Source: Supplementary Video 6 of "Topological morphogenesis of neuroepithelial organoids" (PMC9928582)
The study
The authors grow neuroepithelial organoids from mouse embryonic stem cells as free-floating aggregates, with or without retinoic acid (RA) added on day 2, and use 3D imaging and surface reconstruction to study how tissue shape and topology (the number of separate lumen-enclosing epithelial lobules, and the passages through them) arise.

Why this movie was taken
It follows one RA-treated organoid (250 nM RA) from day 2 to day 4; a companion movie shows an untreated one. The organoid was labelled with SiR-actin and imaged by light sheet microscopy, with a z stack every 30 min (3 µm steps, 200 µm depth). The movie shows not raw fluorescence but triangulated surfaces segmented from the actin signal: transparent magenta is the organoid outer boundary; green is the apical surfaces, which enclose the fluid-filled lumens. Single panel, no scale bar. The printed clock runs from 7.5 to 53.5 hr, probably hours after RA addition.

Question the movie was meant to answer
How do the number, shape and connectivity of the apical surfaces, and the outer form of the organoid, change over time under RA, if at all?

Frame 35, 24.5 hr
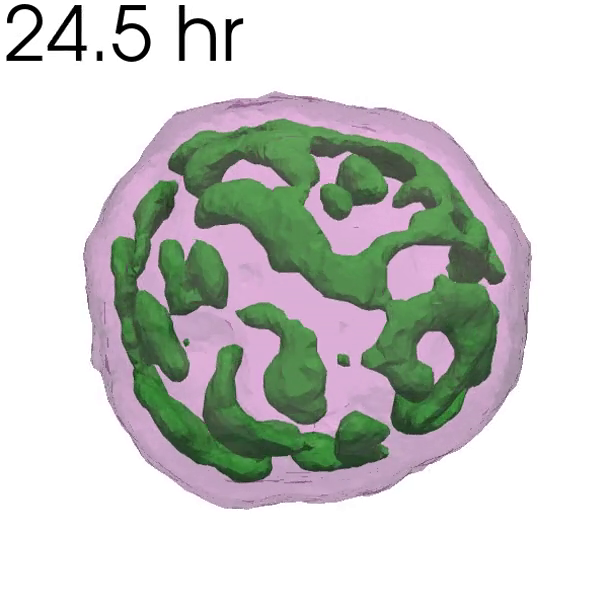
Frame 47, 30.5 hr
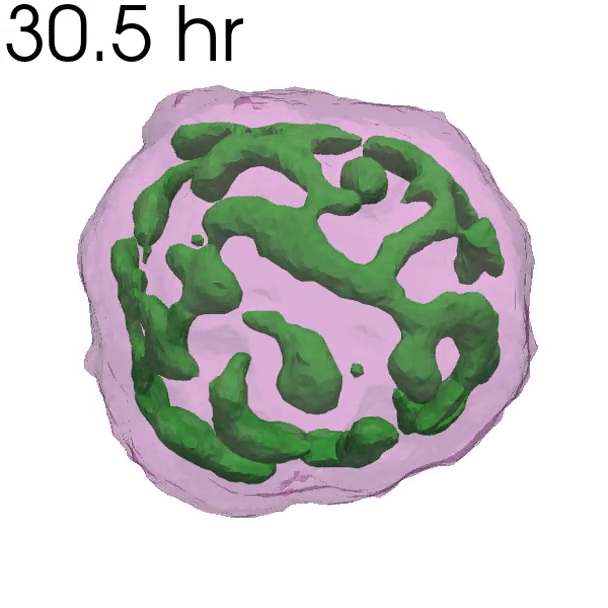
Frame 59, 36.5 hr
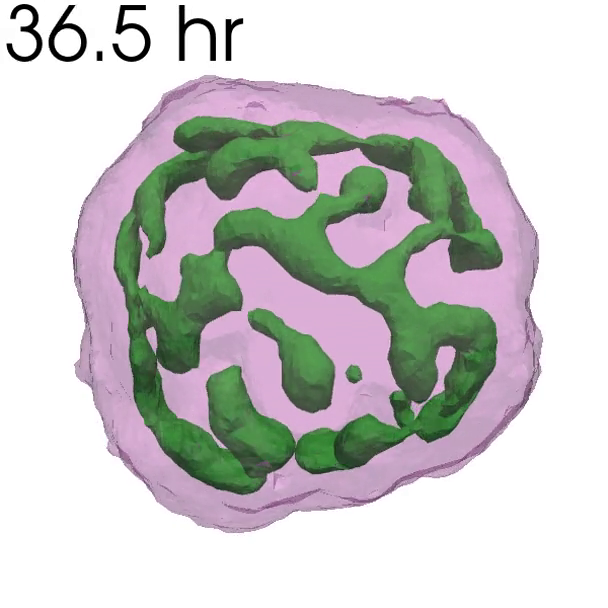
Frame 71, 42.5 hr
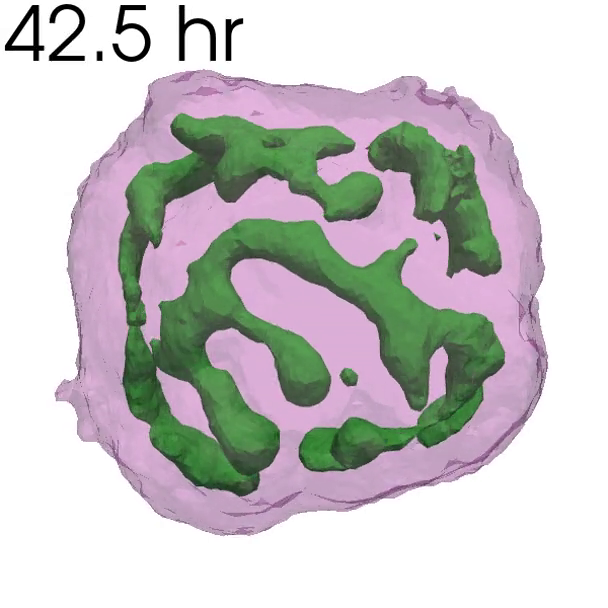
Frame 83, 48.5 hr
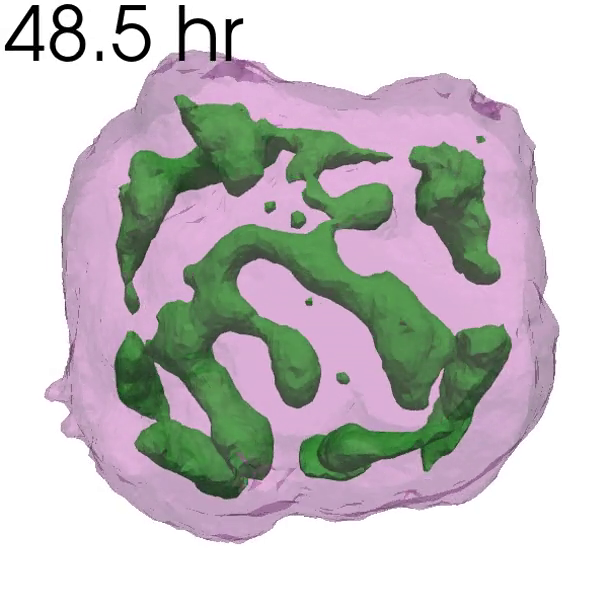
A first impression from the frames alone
A lumen changes host and then changes back, so lumen fusion is reversible. Seen: the arm joins the junction of arc and big surface, hangs from the arc alone at 33.5 hr, from the big surface alone at 36.5 hr, and from the arc again by 42.5 hr. The earlier notes report that raw actin follows both switches. Known: cyst lumens are usually described as merging irreversibly toward one cavity. Inference: this resembles a neighbour exchange between whole lumens, which changes connectivity without needing to change lumen number. Tissue on either side of a closing neck would have to meet and seal, so fission would be an active epithelial step.

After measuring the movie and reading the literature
A small lumen swaps neighbours, then swaps back
In one arm followed in one brain-tissue organoid, the actin-lined surface of a small cavity left one neighbour for another and hours later returned by a fainter link; whether the fluid was ever cut off was not tested.

What is missing comes first. No dye, junction label, minute-scale imaging or original 3D stack is available, so loss of fluid continuity and sealing of tissue cannot be tested. The swap and return was seen once: one arm, one organoid.

In the mesh the arm hangs from the upper arc alone at 33.5 h, touches both arc and big surface, sits on the big surface alone by 36.5 h, touches both again from 39 h, and is on the arc alone from about 42.5-43 h. Thin necks elsewhere blink between frames, so the mesh alone would not convince.

Raw actin of the same organoid was registered to it and the weakest point between arm and each host measured, then repeated with nine settings. Median contrast for arc against big surface is 3.07 to 0.87 at 33-33.5 h, 0.50 to 5.17 at 35.5-36.5 h, 0.32 to 2.97 at 37.5-38.5 h, and 1.24 to 0.16 at 42-45 h. Ordering never changed with the settings in these windows. Cut necks fall to about the level before the arm had joined anything. Gaps are plain by eye.

Several measurements weaken the story. The return link is less than half as bright as the first, fades to 0.77 by 45.5-48 h, and resembles the undecided contacts at 39-41.5 h. A comparison neck at the teardrop fluctuates up to about two-fold between frames, so values near 1 cannot be classified. The mesh re-links arm and big surface at 48.5-50.5 h, where raw data are too blurred to check.

Of four necks measured, three were cut for hours and one re-formed in raw. The right-hand arm thins to background by 43 h and its stump retracts without return. The teardrop neck stayed joined from 38 h. Cutting is therefore not confined to one site in this organoid; reversal rests on one event.

The separation is well supported, the return moderately, and the mechanism not at all. A narrow surviving channel is the strongest rival; debris beside the neck leaves cell death open.

The source paper names only two kinds of fusion and counts net changes. Its averages nevertheless show late loss of links, and neither text nor note discusses fission. Pruning of epithelial lumen links, with predicted reopening, is known in pancreas (PMC6080801). What remains is a single live case in neuroepithelium, worth following by counting gross fusion and fission in the original stacks of all seven organoids, since a net count cannot show both.

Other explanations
1. Threshold flicker. Apical surface is cut by multi-Otsu on each stack, and other necks blink in single frames (58/59). It explains frame 61. Against: in raw, the two necks reverse order by 3- to 10-fold for hours in every setting tried. About 0.1 for the main switches.
2. A thin channel or closed seam with weak actin persists. For: voxels 2.76 x 2.76 x 3 micrometres, 30 min steps; faint dots cross the gap at 37 h. Against: intensity falls to the never-joined level. About 0.3; this is the strongest rival to loss of fluid continuity.
3. Overlap in projection, or dim spots in line, gives a false return link. For: the return is faint (1.24, then 0.77). Against: the 3D mesh shows a confluent neck from frame 71 on. About 0.2 for the return; lower for the first switch, where contrast exceeds 5.
4. Dying cells at the neck. Bright ring-like particles lie beside it at 38.5-40 h. Could cause, accompany or be unrelated; about 0.15 as cause, untested.
5. Growth and outer lobe separation stretch necks until they part. A possible mechanism of fission, not a competitor; untested.

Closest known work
Nearest opened: PMC6080801 (keyword passages). Pancreas ducts go from an over-connected mesh to a tree by loss of low-flow links; authors suggest cell rearrangement and predict that closing a non-redundant duct would raise pressure and reopen it. Same: epithelial lumen links are removed, reopening predicted. Differs: network stages and a model; no link followed live through closing and rejoining in the passages seen. Left as new: one live example, in neuroepithelium, of a link cut and re-formed with a host swap in between.
PMC9928582 (source; opened): same organoid, fusion classes only, net reversals in plots.
PMC4401649 (abstract only): live vessel pruning with lumen collapse and contact resolution; endothelium, no return mentioned.
PMC12390842 (opened, keyword passages): live brain-organoid lumens; the tracker permits two children per lumen, passages seen report fusions only.
PMC12238380 (opened, keyword passages, plus abstract): several systems end in one lumen; fusion emphasised.
PMC12807866 (opened, keyword passages): overall lumen form can be reversed by pressure and proliferation; no neck switching in passages seen.

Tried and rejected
Same-frame-number matching of raw to mesh (offset 0), replaced by clock-matched offset 8. Automatic registration of SV10 to SV6 failed (correlation 0.35); compared by eye. Projected component and hole counts depend on overlap and edges and are not used as lobule number or genus. The 2D mesh contact score in a check over-calls contact and is not used. Reading every mesh contact as real was rejected because of one-frame blinks. The idea that RA keeps genus low by cutting links was dropped: it needs fission rates in several organoids of both conditions. No absolute distances are given, as SV4 has no scale bar.

